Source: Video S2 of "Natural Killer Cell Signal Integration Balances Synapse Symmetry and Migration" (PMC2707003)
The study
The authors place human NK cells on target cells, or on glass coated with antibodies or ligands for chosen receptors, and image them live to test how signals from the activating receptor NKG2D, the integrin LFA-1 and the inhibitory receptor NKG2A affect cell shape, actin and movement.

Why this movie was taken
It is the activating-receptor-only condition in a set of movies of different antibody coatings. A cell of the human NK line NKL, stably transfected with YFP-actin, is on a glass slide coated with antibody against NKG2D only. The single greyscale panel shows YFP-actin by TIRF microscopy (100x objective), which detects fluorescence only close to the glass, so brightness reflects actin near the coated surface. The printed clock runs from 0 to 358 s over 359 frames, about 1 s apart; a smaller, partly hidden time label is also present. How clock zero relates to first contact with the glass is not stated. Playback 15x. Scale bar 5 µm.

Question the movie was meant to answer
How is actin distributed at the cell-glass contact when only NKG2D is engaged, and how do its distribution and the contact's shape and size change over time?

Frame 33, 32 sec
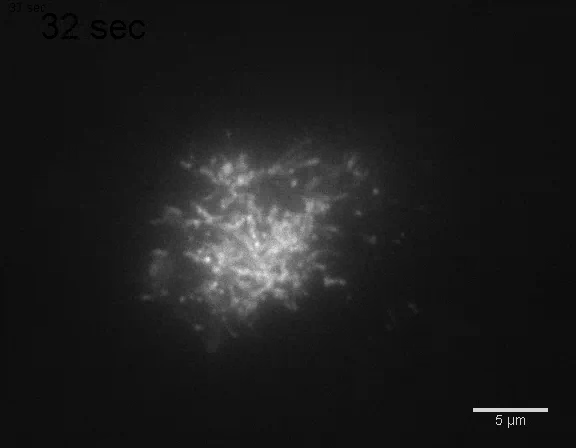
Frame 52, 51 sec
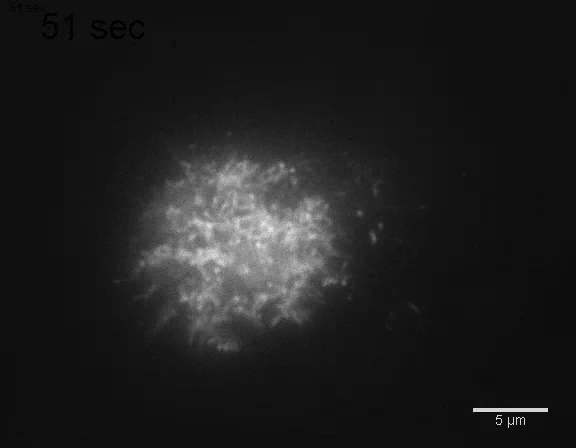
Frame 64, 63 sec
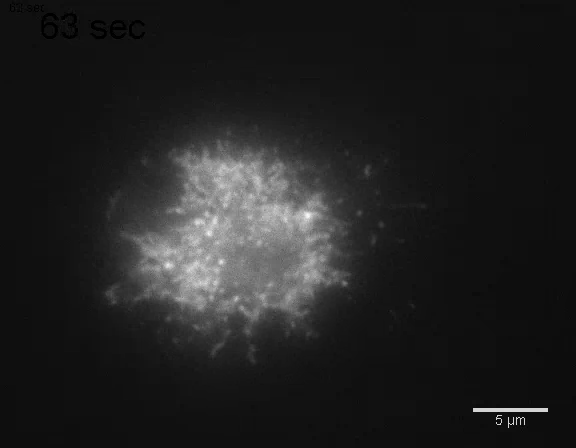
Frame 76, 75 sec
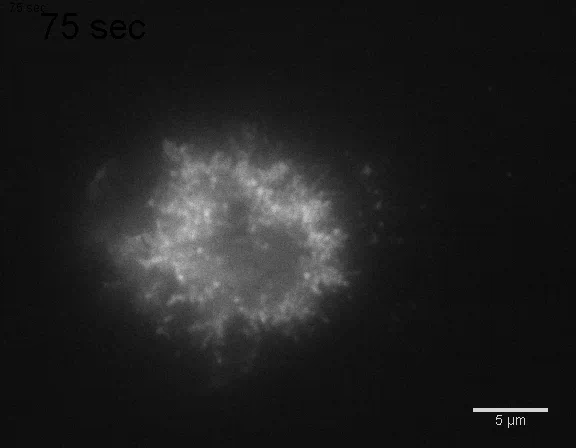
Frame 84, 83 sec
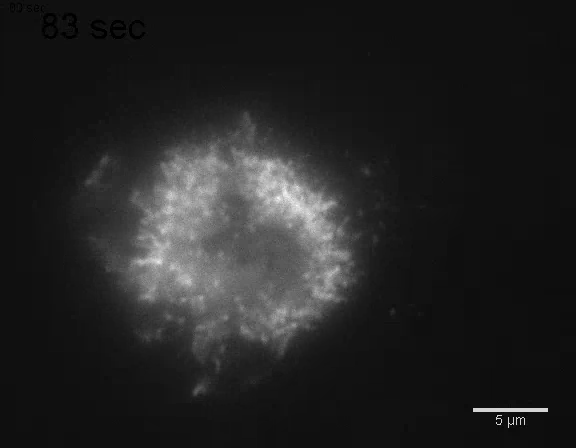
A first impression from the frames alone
Actin clears first where it was assembled first. Seen: crowded puncta at 0-10 s become the densest mesh at 20-40 s. The smooth clearing that starts at about 53-55 s opens over roughly this same off-centre region, while younger mesh on the upper and left sides persists longer. Inference: filament loss may follow local network age or cumulative NKG2D signalling (delayed inhibition, ADF/cofilin ageing, receptor internalisation), not the geometric centre. The annulus would then be the outer part of an expanding assembly-then-loss wave. The alternatives are arrival of the centrosome, granules or nucleus above this spot, or membrane lifting there.

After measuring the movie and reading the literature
Actin clears off-centre, inside the earliest mesh
In the one killer cell filmed, the first gap in the actin mesh opened about 2 µm off-centre, inside the patch that assembled early, but other equally early spots were among the last to clear, so age alone does not set where actin disappears.

The evidence is one actin cell and one clearing event; membrane and actin were never filmed together, so the cause is untested.

This natural killer cell, settling on anti-NKG2D glass, first makes scattered actin foci, which thicken over 40 s into a mesh; then a hole opens. The reader saw that the hole opens where early mesh was densest, and that holds. A smooth zone appears at 53-55 s, reaches 16 µm² by 76 s, and lies 2.1-2.65 µm from the contact's centre before re-centring by 130 s. Its footprint held 1.8-2.0 times the average early actin. That overlap is borderline beyond chance: p 0.03-0.14 against rotations, and 0.07-0.13 for plain 0-10 s intensity against translations, though 0.000-0.04 for punctate texture.

'Clears first where assembled first' is only partly supported. Among pixels assembled by 45 s and clearing after 50 s, onset correlates with clearing (0.39-0.68), and after correction for radius (0.29-0.59). Distance from the contact's centre at 48 s does about as well (0.36-0.76). A first intensity measure gave no correlation, for a technical reason. Two results go against a simple timer: the delay shortens for later mesh (slope 0.5-0.73), and upper-right foci present at time zero keep their texture past 100 s, while left-side mesh formed by 40 s has halved by 82 s.

Texture goes before all signal does: diffuse fluorescence in the hole is 87% of the surrounding mesh at 57 s and 71% at 76 s, later falling to 54%. In the membrane-dye movie on the same coating, the early bright mesh lost texture in 4 of 4 usable cells. Mean dye stayed nearly level in only 1 of 4 and fell by about a third or more in 3 of 4. I infer that early actin fills membrane folds and that clearing is largely flattening with actin loss; a slight lift of the membrane is not excluded. In cytotoxic T cells the link between clearing and flattening is published, as is central loss about 52 s after contact, the nearest known result. Imposed local TCR signalling also clears actin locally.

The source paper reports the ring and its dissipation, but not the eccentric opening in the passages and figures opened. Other coatings show no comparable hole, though two of those movies start late. What remains new is an eccentric start in one cell. Two-colour imaging of several cells would separate flattening from an age timer.

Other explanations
1. Local age or cumulative-signal timer (the reader's idea) as main determinant, ~22%. FOR: partial correlation with onset survives radius control in most settings; cumulative early signal gives 0.46-0.79, in intensity settings as good as or better than distance. AGAINST: lag not constant (slope of clearing on onset 0.5-0.73; lag SD 13-14.8 s against clearing SD 16-18 s for intensity); in texture settings distance often beats onset (0.75 against 0.54); a t=0 site outlives mesh formed ~40 s later; age and centrality confounded (rho ~0.5). Deciding test (several actin cells) cannot be run: one movie.
2. Membrane lifting out of the evanescent field, ~10%. FOR: dye dims in 3 of 4 S1 cells; confocal cannot resolve a lift of ~100 nm. AGAINST: smooth signal above background remains in both movies.
3. Centrosome, granule or nucleus arriving above, ~8%. FOR: off-centre start. AGAINST: in CTL actin loss precedes centrosome docking, ~52 s against ~6 min. No marker here: untested.
4. Mesh carried outward by flow, ~5%. Median radial motion ~1 nm/s at 50-72 s; weak, since the only control was a synthetic shift and the method may lock to zero.
5. Bleaching, flicker, saturation: unlikely; clearing is local while other mesh brightens.

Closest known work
Nearest: PMC4448150 (opened): CTL accumulate actin across the synapse, then lose it centrally ~52 s after contact (n = 15 cells) while the rim stays dense. Same sequence and timescale. What is left as new: in an NKL cell on anti-NKG2D alone, the hole starts 2.1-2.65 µm off-centre within early mesh and re-centres (1 cell).
PMC3936284 (opened): actin-rich interdigitations become flat as actin clears, in CTL by EM and confocal. Same proposed cause.
PMC6162341 (opened): PIP2 and PIP5K loss drives actin depletion in CTL.
PMC6608937 (opened): F-actin clears where TCR is photoactivated in T cells, via DAG and PKC. Closest to 'clearing follows local signalling'; the stimulus there is imposed.
PMC12111861 (opened review): expanding actin ring with cortical actin disrupted inside it in macrophage frustrated phagocytosis; closest to an assembly-then-loss wave.
PMC12936205 (opened): T cell synaptic actin waves; passages read do not address first clearing.
PMC3172191, PMC3172219 (openings of abstracts only): actin at NK synapses where granules are secreted.

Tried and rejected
First measure (intensity relative to the contact's 90th percentile) gave no positive onset-clearing correlation (-0.22 to 0.00), but it counted edge pixels not yet assembled as cleared; the texture version of the same measure gave 0.29-0.56. Replaced by own-peak decay and texture. The unrestricted correlation (0.63-0.75) is partly mechanical, so it was repeated on pixels on by 45 s and clearing after 50 s. First S1 analysis with one fixed threshold mixed dim and bright cells; there the early-zone dye usually held or rose rather than fell, and it was uninformative on texture. Repeated per cell: c/h and b/g are duplicates, b, d, g are too dim or misplaced, e is cut by the crop, leaving a, c, f, i. Two scripts failed (a check wholly, end of) and were redone.

